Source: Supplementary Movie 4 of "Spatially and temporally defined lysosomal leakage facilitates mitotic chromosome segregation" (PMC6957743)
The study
The authors ask whether lysosomes, and the lysosomal protease cathepsin B (CTSB), have any role in mitosis. They use cultured human cells and mouse tissues, and drugs or genetic means to alter lysosomes or CTSB.

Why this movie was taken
It is the CTSB-inhibitor member of a set of three; the others show cells given the solvent DMSO or concanamycin A, which blocks lysosomal acidification. Human U2OS osteosarcoma cells express H2B-EGFP (green, chromatin) and mCherry-α-tubulin (red, microtubules). According to the movie description, they were held in late G2, released and treated for 2 h with Ca-074-Me, a direct CTSB inhibitor (dose not given for this movie). Live confocal imaging at one frame every 2 min; each frame is a merged maximum projection. Single panel, several cells in view, no printed clock; the axis arrows at lower left mark 5 µm.

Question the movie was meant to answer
How do cells treated with the CTSB inhibitor go through mitosis, and how do their chromosomes behave as they divide?

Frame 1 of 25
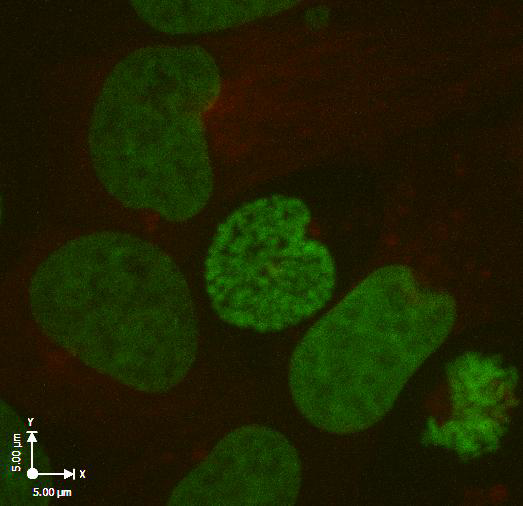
These U2OS cells are caught around entry into mitosis, out of step with one another even though they were released together from late G2. Normally CDK1-cyclin B drives chromatin compaction and nuclear envelope breakdown. Microtubules from two centrosomes then capture the kinetochores, and once all are attached, the checkpoint lets separase cut cohesin so that the sister chromatids part. CTSB is usually confined to lysosomes. Inhibiting it tests whether some of its activity is needed for this sequence, especially for clean chromatid separation. Neither lysosomes nor CTSB is labelled, so only the consequences for chromatin and spindle can be read here.

The central cell is in prophase: H2B-EGFP resolves into condensed threads still held within a smooth nuclear outline, and a tubulin focus in the nuclear notch is probably a centrosome, with a fainter second focus over the nucleus. Its neighbour at the lower right is further on, in prometaphase, with ragged, envelope-free chromosomes and tubulin on two sides, probably the spindle poles. The other nuclei have diffuse, even chromatin and are in interphase, perhaps still G2. So condensation and mitotic entry can occur with the inhibitor present, although one frame cannot show whether their timing is normal.

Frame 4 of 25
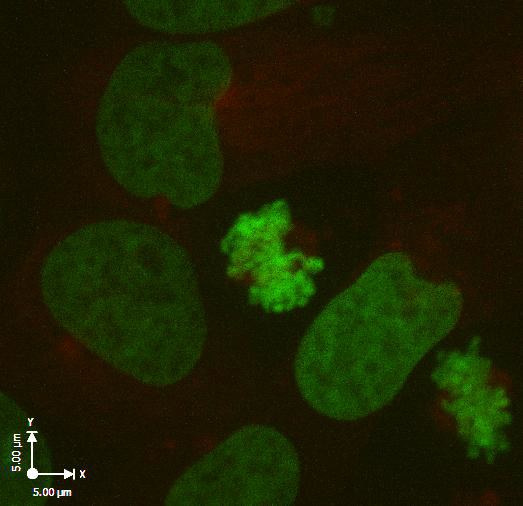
The central cell has broken down its nuclear envelope and begun prometaphase. Its threads thicken while the smooth nuclear outline still holds at 2 min. By 4 min the outline is ragged with chromosome arms jutting out, so breakdown fell roughly between those times. By 6 min the chromosomes have drawn inward into a compact mass. In U2OS cells this early inward movement is mostly independent of microtubules and comes from contraction of an actomyosin network on the envelope remnants (PMC6634967), so that is probably at work here, with microtubule capture adding to it; actin is not labelled. The tubulin focus that lay over the nucleus now sits on the side opposite the one in the notch, which supports reading both as centrosomes, now setting up a bipolar spindle.

The more advanced neighbour has gathered its chromosomes into a rough plate between two tubulin-rich poles, with arms still projecting, so it is in late prometaphase or near metaphase. Envelope breakdown, spindle bipolarity and congression therefore proceed with the inhibitor present; chromatid separation is still untested. The surrounding nuclei remain in interphase.

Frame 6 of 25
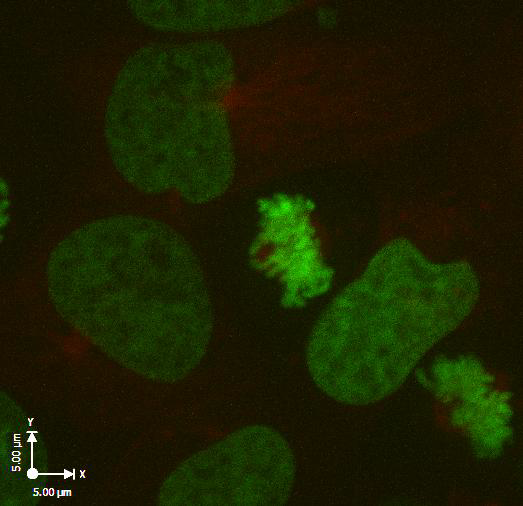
The central cell is carrying its chromosomes toward the spindle equator. Between 6 and 10 min the compact mass narrows from about 8 to 6 µm along the spindle, with little change in length, leaving a rough band across the line between the two tubulin foci, as expected when sister kinetochores become attached to opposite poles. Congression is incomplete: on one side, chromosome arms still loop around a tubulin-rich spot, probably a pole or the microtubules near it. These chromosomes may still lack bipolar attachment, and only six to eight minutes after envelope breakdown such stragglers are ordinary.

The more advanced neighbour has not entered anaphase. Its chromosomes remain one ragged mass between the poles, no tighter than before, with an arm or chromosome jutting from one end. Late prometaphase therefore fits better than metaphase, and unattached kinetochores are probably keeping the checkpoint active. Four minutes is too short to call this an inhibitor-induced delay. A third cell at the left edge, of which only a continuous, smooth rim showed at 2-4 min, now presents separate condensed chromosome pieces, so it has probably lost its envelope since.

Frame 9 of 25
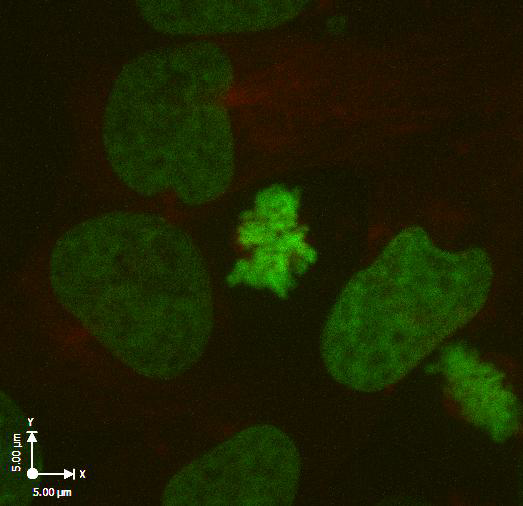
The two mitotic cells are still aligning chromosomes, and neither has separated its chromatids by 16 min. The neighbour has made the clearer progress. Its ragged mass has tightened into a straighter, narrower band between two flanking tubulin zones, as expected when most sister pairs become bi-oriented and opposing kinetochore pulls, with chromokinesins pushing on the arms, hold them at the equator. A small protrusion persists at the plate's end nearest the interphase nucleus, so it is close to metaphase, but full alignment is not assured.

The central cell has not refined its band. At 12 min an arm or chromosome reaches out on the side of the tubulin-rich spot; it is no longer distinct at 14 min, yet by 16 min the mass is broad and lobed. Chromosomes are probably still exchanging attachments, although spindle rotation or tilt could also broaden the projected plate. About 12-14 min after envelope breakdown, this is not evidence of an inhibitor-induced delay.

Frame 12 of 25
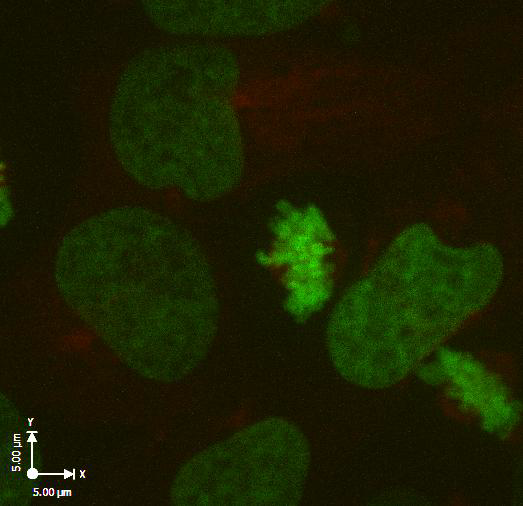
The central cell is now assembling a real metaphase plate, and neither mitotic cell has separated its chromatids by 22 min. Its broad, lobed mass lengthens and narrows as side lobes are drawn in, and tubulin now flanks both faces, so most sister pairs have probably become bi-oriented. Alignment is not complete: at 22 min one chromosome or arm reaches out from the middle of the plate toward a pole. The plate also tilts and swings back while moving toward the adjacent interphase nucleus by more than the field drifts, so the spindle is probably still rotating and being pulled by cortical dynein on astral microtubules.

The neighbour's plate has become narrower, but the protrusion at its end has grown into a dimmer lobe, probably a few chromosomes off the plate or a tilted plate edge. Even one unattached kinetochore can sustain the checkpoint, which could explain its wait. At about 18–20 min after envelope breakdown for the central cell, and at least 22 min for the neighbour, an inhibitor-induced delay cannot be claimed without the DMSO cells.

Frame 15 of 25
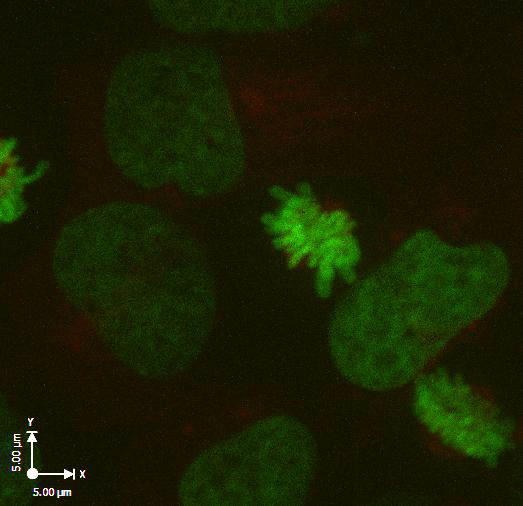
The central cell is rotating its spindle but has not separated its chromatids by 28 min, about 24-26 min after envelope breakdown. The plate swings some 30-40° by 26 min, the flanking tubulin turning with it, which strengthens the rotation reading; cortical dynein is the likely motor. The chromosome reaching poleward at 22 min rejoins the mass. At 28 min, however, arms splay from its ends and faces, through renewed chromosome movement, loosened arm cohesion or a tilted plate; H2B cannot tell these apart.

The neighbour draws its dim end lobe into the plate by about 26 min, so the lobe was probably late-aligning chromosomes or a tilted edge. At 28 min the chromatin is broader, with tubulin on both faces but no clear gap: tilt or the very start of anaphase.

The third cell, now further into view, has condensed chromosomes curved around tubulin with one arm jutting outward, so it is probably in prometaphase.

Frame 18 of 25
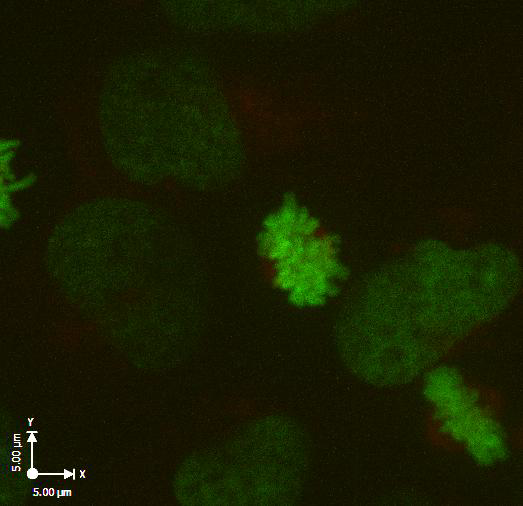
The neighbour is back in a compact, metaphase-like state but has not entered anaphase by 34 min. Its broad chromatin narrows within 2-4 min into a straight plate with tubulin flanking both faces, as narrow as it was at 22-26 min. The breadth at 28 min was therefore tilt or loose alignment, not anaphase onset. Bi-oriented attachments probably now hold the chromosomes at the equator. H2B and tubulin cannot show whether the checkpoint is satisfied or separase still inactive.

The central cell draws in its longest splayed arms while its plate swings back by about 30°, close to the angle it had at 24 min, with tubulin still on opposite faces. The spindle is therefore rocking rather than turning steadily, as expected if cortical pulls on astral microtubules are not yet balanced. Retraction argues against lasting separation of the arms and favours chromosome movement or a tilted plate. Its chromatin remains broad and lobed, so alignment may be incomplete. At about 30-32 min after envelope breakdown this is not an abnormal wait: in the DMSO movie of this set, three cells took from about 16 to nearly 40 min to reach anaphase.

The third cell keeps arms jutting outward and shows no clear anaphase, though much of it lies out of view.

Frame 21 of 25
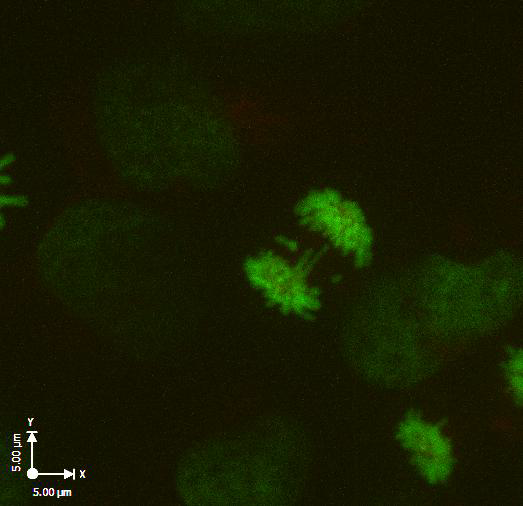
Both mitotic cells have entered anaphase, so separase has evidently been activated and most cohesin cut with the inhibitor present. The neighbour goes first: its plate splits by 36 min and the two sets are far apart by 38 min. The gap in view looks free of chromatin, apart from short arms trailing toward the sister set. The central cell follows at about 36-38 min, some 32-36 min after envelope breakdown, which is within the spread of DMSO-treated cells in this set. Its plate broadens into a striated round mass, a form that a DMSO-treated cell also takes just before its sets part, and then resolves into two sets about 10 µm apart by 40 min.

This segregation is not clean. Thin H2B-positive threads stretch from one set toward the other, and a rod-like piece and a smaller dot lie in the zone between them. Trailing arms alone are ordinary this early, as DMSO-treated cells show them too; the detached pieces and the thread that nearly reaches the other set are the more suspicious features. The threads are probably unresolved or trailing chromatid arms, through residual catenation or cohesion; the detached pieces are probably lagging chromosomes, perhaps merotelically attached, or fragments. This fits a role for CTSB in chromatid separation, but U2OS cells also missegregate without drugs, so a single cell cannot show cause.

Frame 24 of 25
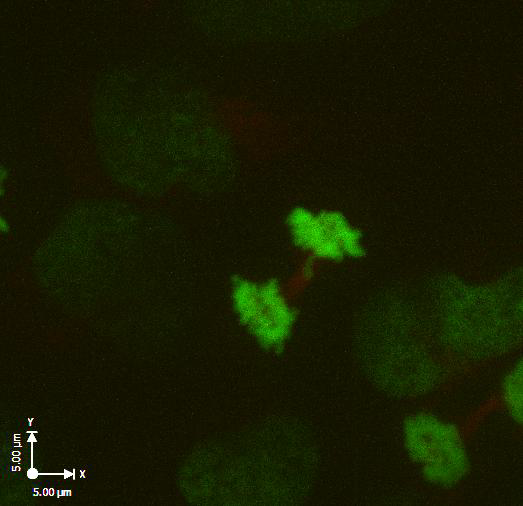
The central cell is moving from anaphase into telophase with its chromatid separation still incomplete. Its two sets reach about 12 µm apart by 42 min and 12.6 µm by 44 min, then lie only 11.6 µm apart at 46 min. Spindle elongation has therefore probably ended, although a spindle tipping out of the image plane would also shorten this distance. A DMSO-treated cell of this set went on to about 16 µm by a comparable time, and chromatin bridges are known to slow anaphase elongation in U2OS cells (PMC10509460), but one cell of each kind cannot show that the thread held these sets back.

The rod-like piece joins the nearer set by 42 min, which favours a lagging chromosome over a free fragment. One thin H2B-positive thread still nearly spans the gap at 42 min and fades toward one set at 44 min. By 46 min only a short stalk with a swollen end remains on the other set. The thread has probably been resolved, broken or recoiled, with residual catenation or cohesion both possible causes. The small dot is no longer separate and may be part of that swelling.

A tubulin bundle now joins the sets, with the stalk lying in it: the central spindle, probably being compacted by a cleavage furrow. The neighbour formed this bundle by 42 min; it narrows as its chromatin smooths and dims, with no visible chromatin bridge. That suggests telophase decondensation and makes the segregation defect uneven between cells. The third cell shows no anaphase.

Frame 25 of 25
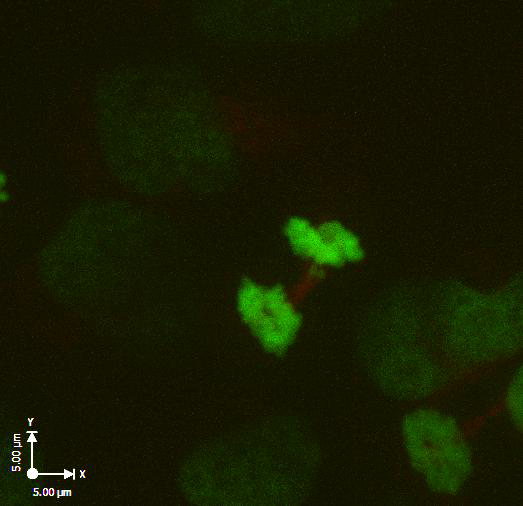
The central cell is in telophase, and its trailing chromatin is being drawn back toward the set it belongs to. By 48 min the stalk has shortened to a dim tuft, about two-thirds its earlier length and broader, at the end of the tubulin bundle. No H2B-positive thread spans the gap, so any remaining link is below detection. The tuft could merge with that nucleus or be left out as a micronucleus; the movie ends too soon to tell. The two sets now lie only about 11 µm apart, closer than at 46 min, so they have settled toward each other or the cell is tipping. Both sets have lost most of their spiky arms and become smoother, lobed masses, as expected when chromosomes cluster before the envelope reforms. The tubulin bundle is narrower, consistent with furrow ingression, but abscission is not seen.

The neighbour's visible daughter chromatin is larger and dimmer while its total H2B signal hardly changes, which supports decondensation rather than bleaching. The third cell is nearly out of view.

Both followed cells therefore divided with the inhibitor present, but only one showed threads and lagging chromatin. In the DMSO movie, two cells whose gap can be seen had only trailing arms in early anaphase and no lasting thread. The difference is compatible with CTSB aiding chromatid separation, but so few cells cannot establish it.

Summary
At mitosis, CDK1-cyclin B normally drives chromosome condensation and envelope breakdown. Spindle microtubules then bi-orient sister chromatids, and separase cuts cohesin once the checkpoint is satisfied. H2B-EGFP and tubulin show these steps proceeding with the CTSB inhibitor present. The central cell was in prophase at 0 min, lost its envelope between about 2 and 4 min, and congressed chromosomes into a rough plate that rocked back and forth and was broad and lobed again from 28 min. It entered anaphase at about 36–38 min. At 40 min thin chromatin threads and two small pieces lay between its sets. The rod-like piece rejoined one set by 42 min, the last thread shrank to a stalk by 46 min, and a small tuft remained at 48 min. Its sets were farthest apart, about 12.6 µm, at 44 min and about 11 µm apart at 48 min. The neighbour, already in prometaphase at 0 min, had a compact plate by about 22–26 min and again at 34 min, split by 36 min and reached telophase without a visible bridge. Both built a central tubulin bundle. A third, partly visible cell showed no anaphase, and several neighbours stayed in interphase.

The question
Partly. Inhibitor-treated cells can break down the envelope, build a bipolar spindle, align chromosomes and enter anaphase, so CTSB inhibition did not block division here (frames 1–21). Nor is a delay evident: the central cell took 32–36 min from envelope breakdown to anaphase, and three DMSO-treated cells took about 16, 26 and 37 min. Segregation was faulty in one of the two cells followed: frame 21 shows threads and lagging pieces, and frames 22–25 show their slow, nearly complete resolution. Trailing arms alone mean little, because DMSO-treated cells show them in the first minutes of anaphase. The thread still present at 42–44 min and the detached pieces had no clear counterpart in the two DMSO cells whose gap is visible; in the third, one set lay partly outside the imaged depth. In the CTSB-siRNA movie one cell also kept a thread between its sets for about 8 min and another left a small detached piece, while the control-siRNA cell parted cleanly. That makes CTSB loss a more likely common cause, but these are a few selected cells. Residual cohesion, catenation and merotelic attachment cannot be distinguished, and U2OS cells also missegregate without drugs. An interphase cell here already carries a small round H2B-positive body about 3 µm wide at 0 min, probably a micronucleus from an earlier division.

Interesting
The central cell's arms splayed at 28 min and then drew in, well before anaphase. This could mean loosened arm cohesion or chromosome movement; plate tilt may mimic it, and the plate was swinging at the time. Confidence is low. Kinetochore-labelled 3D imaging, with chromosome spreads scored for arm cohesion, would test it.

The central cell's daughter sets drew closer after 44 min, from about 12.6 to 11 µm, whereas one DMSO-treated cell went on to about 16 µm. The thread may have restrained elongation, as bridges do in other U2OS work (PMC10509460), or the spindle may have tipped out of plane; the approach continued after the thread was gone, which favours tipping or relaxation. Confidence is low. Measuring pole-to-pole distance in 3D in many cells, with and without threads, would test it. The dim, tubulin-containing centre of the late daughter chromatin (frame 25) is less telling, because DMSO-treated daughters show it too.

The third cell has condensed chromosomes from 10 min to 48 min, when in view, with no anaphase seen, and arms jut outward at 40 min. Its checkpoint may be held active by unaligned chromosomes, although about 40 min is close to the slowest DMSO cell. Confidence is low because most of it is out of view. Timing many whole cells, with Mad2 imaging and an Mps1 inhibitor, would test it.

